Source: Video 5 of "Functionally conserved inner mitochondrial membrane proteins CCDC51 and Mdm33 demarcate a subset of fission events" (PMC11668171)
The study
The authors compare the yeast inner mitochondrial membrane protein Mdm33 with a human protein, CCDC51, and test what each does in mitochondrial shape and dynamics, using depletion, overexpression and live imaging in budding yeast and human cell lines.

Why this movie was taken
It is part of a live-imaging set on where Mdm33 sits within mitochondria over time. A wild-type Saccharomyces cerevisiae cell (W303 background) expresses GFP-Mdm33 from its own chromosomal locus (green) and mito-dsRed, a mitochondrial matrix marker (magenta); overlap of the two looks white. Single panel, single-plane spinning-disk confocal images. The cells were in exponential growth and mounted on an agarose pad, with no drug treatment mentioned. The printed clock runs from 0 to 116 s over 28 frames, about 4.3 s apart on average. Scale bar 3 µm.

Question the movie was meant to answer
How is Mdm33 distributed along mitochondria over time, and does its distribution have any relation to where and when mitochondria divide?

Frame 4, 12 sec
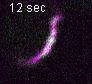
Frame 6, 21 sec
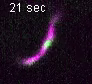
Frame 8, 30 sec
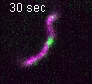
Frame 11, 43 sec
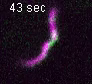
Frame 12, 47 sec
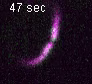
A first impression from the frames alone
Mdm33 compacts into one focus before the matrix visibly breaks there, and the focus becomes poor in matrix marker while the tubule is still joined. Seen: a stretched Mdm33 patch at 17 s becomes a compact focus at 21-30 s. Mdm33 increasingly dominates over mito-dsRed there, and the matrix drops sharply at the same site by 38 s. The lag from compaction to break is therefore roughly 13-17 s. Known: Mdm33 is an inner-membrane protein with coiled coils in the matrix. Inference: Mdm33 on facing inner membranes may bind across the lumen, zip the cristae or boundary membrane together and push matrix out, so the inner compartment narrows before the outer membrane divides. Tilt, colour saturation in the merge or exposure lag could exaggerate the matrix loss, and this is one event.

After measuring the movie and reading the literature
Mdm33 tightens into a spot before mitochondrial break
In one yeast mitochondrion the inner-membrane protein Mdm33 narrows from a stretched patch to one spot about 17 seconds before the inner compartment marker breaks near it, but loss of that marker under the spot is not reliably above chance, so the idea that Mdm33 squeezes the inside out is not shown.

Mdm33 is a yeast inner-membrane protein tied to mitochondrial fission. The first reader saw its patch gather into a spot, the matrix marker thin beneath it and the tubule break there, and proposed that Mdm33 zips facing membranes together and pushes matrix out.

The tests this mechanism most needs, Dnm1 and outer-membrane labels and spots without fission, are absent. The one that could be run came out against it: matrix under the spot is unusually low in 0 of 4 compact frames here and 1 of 10 in the other yeast movie. A different profile measure finds one low frame, at 30 s, ratio 0.72, 9th percentile. The colour change in the merge is mainly concentrated green. The minimum also changes sides of the spot between 34 and 38 s, as tilt and motion would give.

The gathering itself is real, in one event. The Mdm33 peak narrows from 0.95 um at 17 s to about 0.52 um at 25-30 s, and enrichment over its flanks about doubles. Peak signal does not rise, so this looks like redistribution, though display clipping limits that inference. A lasting matrix dip follows at 38 s and reaches 0.30-0.41, so real gaps are detectable. It is not resolved at 68 s, and the pieces part clearly only near 81 s. Calling 38 s a division is inference.

In Video 4 compact spots at 46, 67 and 72 s sit on full matrix, and the break comes about 36 s after the one dip. Human CCDC51 differs: spots are matrix-poor in 83 of 150 pre-break frames, in 3 of 3 movies, and shifting the matrix by one or two frames does not remove this. These movies were chosen by the authors, frames are not independent, and ordinary constriction would look the same.

Klecker and colleagues saw Dnm1-dependent matrix constriction and division without Mdm33. The source paper found the matrix coiled coil dispensable in CCDC51. Septa formed by excess Mdm33 without Dnm1 keep an inner-membrane action possible. The likelier reading is that Mdm33 collects at a site constricted by the usual machinery; that cause is untested here.

The paper already reports foci at 21 of 73 fissions and dispersal in 11 of 21; Figs. 5A and S4 show such foci without measuring matrix. Inner-compartment constriction before division is known in neurons. What remains new is one measured compaction with its lag and a testable hint in the human homologue.

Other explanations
1. Optics or timing alone explains the pre-break dip: the focus sits at a bend, the upper arm leaves focus, and motion between exposures shifts green against magenta. For: the minimum switches sides between 34 and 38 s, no reliable dip in yeast, three z-planes per time point. Against: the human dips stay when matrix from one or two frames earlier or later is used (Video 6 median 0.79 versus 0.72-0.77; Video 8 0.80 versus 0.68-0.80; Video 7 0.55 versus 0.55-0.63), so exposure lag does not explain those. About 25% as the main account of the yeast dip.
2. Mdm33 assemblies narrow the inner compartment or exclude matrix first (reader's zipper). For: self-association and coiled coils on both sides; excess Mdm33 gives septa without Dnm1; human foci matrix-poor. Against: yeast 1 of 14 frames; compact foci in Video 4 on full matrix at 46, 67, 72 s; division without Mdm33; matrix coiled coil dispensable in CCDC51. About 10%; lumen-crossing contact is untested.
3. Local cristae packing or lipid domain holds Mdm33 and leaves less matrix volume without driving fission; cristae and lipids are raised by the authors. Untested; about 5%.

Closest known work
Nearest: PMC11668171 (opened, source): same focus at fission sites and its dispersal; does not measure matrix under the focus or lag.
PMC4680886 (opened, passages; Klecker 2015): Dnm1-dependent matrix constriction and division without Mdm33; septa on Mdm33 overexpression without Dnm1. No Mdm33 timing at division.
PMC5472732 (opened, passages; Cho 2017): the matrix-labelled inner compartment constricts reversibly before division in neurons, Drp1 not needed to start. No Mdm33 or yeast imaging.
PMC11423663 (abstract only): Atg44 and Dnm1 at constriction sites in yeast.
Messerschmitt 2003 (Mdm33 fission hypothesis) was not found in the search and is known only through citations.
Left as new: the measured compaction and about 17 s lag in one event, and matrix-poor CCDC51 foci in three selected human movies.

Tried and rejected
Against the reader: 0 of 4 compact frames matrix-poor by the path-free measure; pooled p=0.066; Video 4 foci on full matrix; no narrowing of the tubule at the focus, 0.36-0.42 um versus 0.36-0.39. In Video 5 matrix from one to two frames earlier at the focus position gives the same ratio (0.84-0.85 versus 0.87), so the small dip is not specific to the focus time.
Against my own reading: human dips do not vanish under the frame-shift test, which optics alone would not predict.
Rejected: strongest relative green anywhere in Video 4 jumped to the far left arm, so its p=1.0 is not evidence; a seeded track was used instead. Focus tracks after 38 s (main) and after frame 70 (Video 6) follow other signal and were dropped. Video 7 tracking in crossing tubules was not checked frame by frame. Channel offset at the focus is 0.09 um or less in the main movie. Bleaching is gradual and does not explain the shape change.

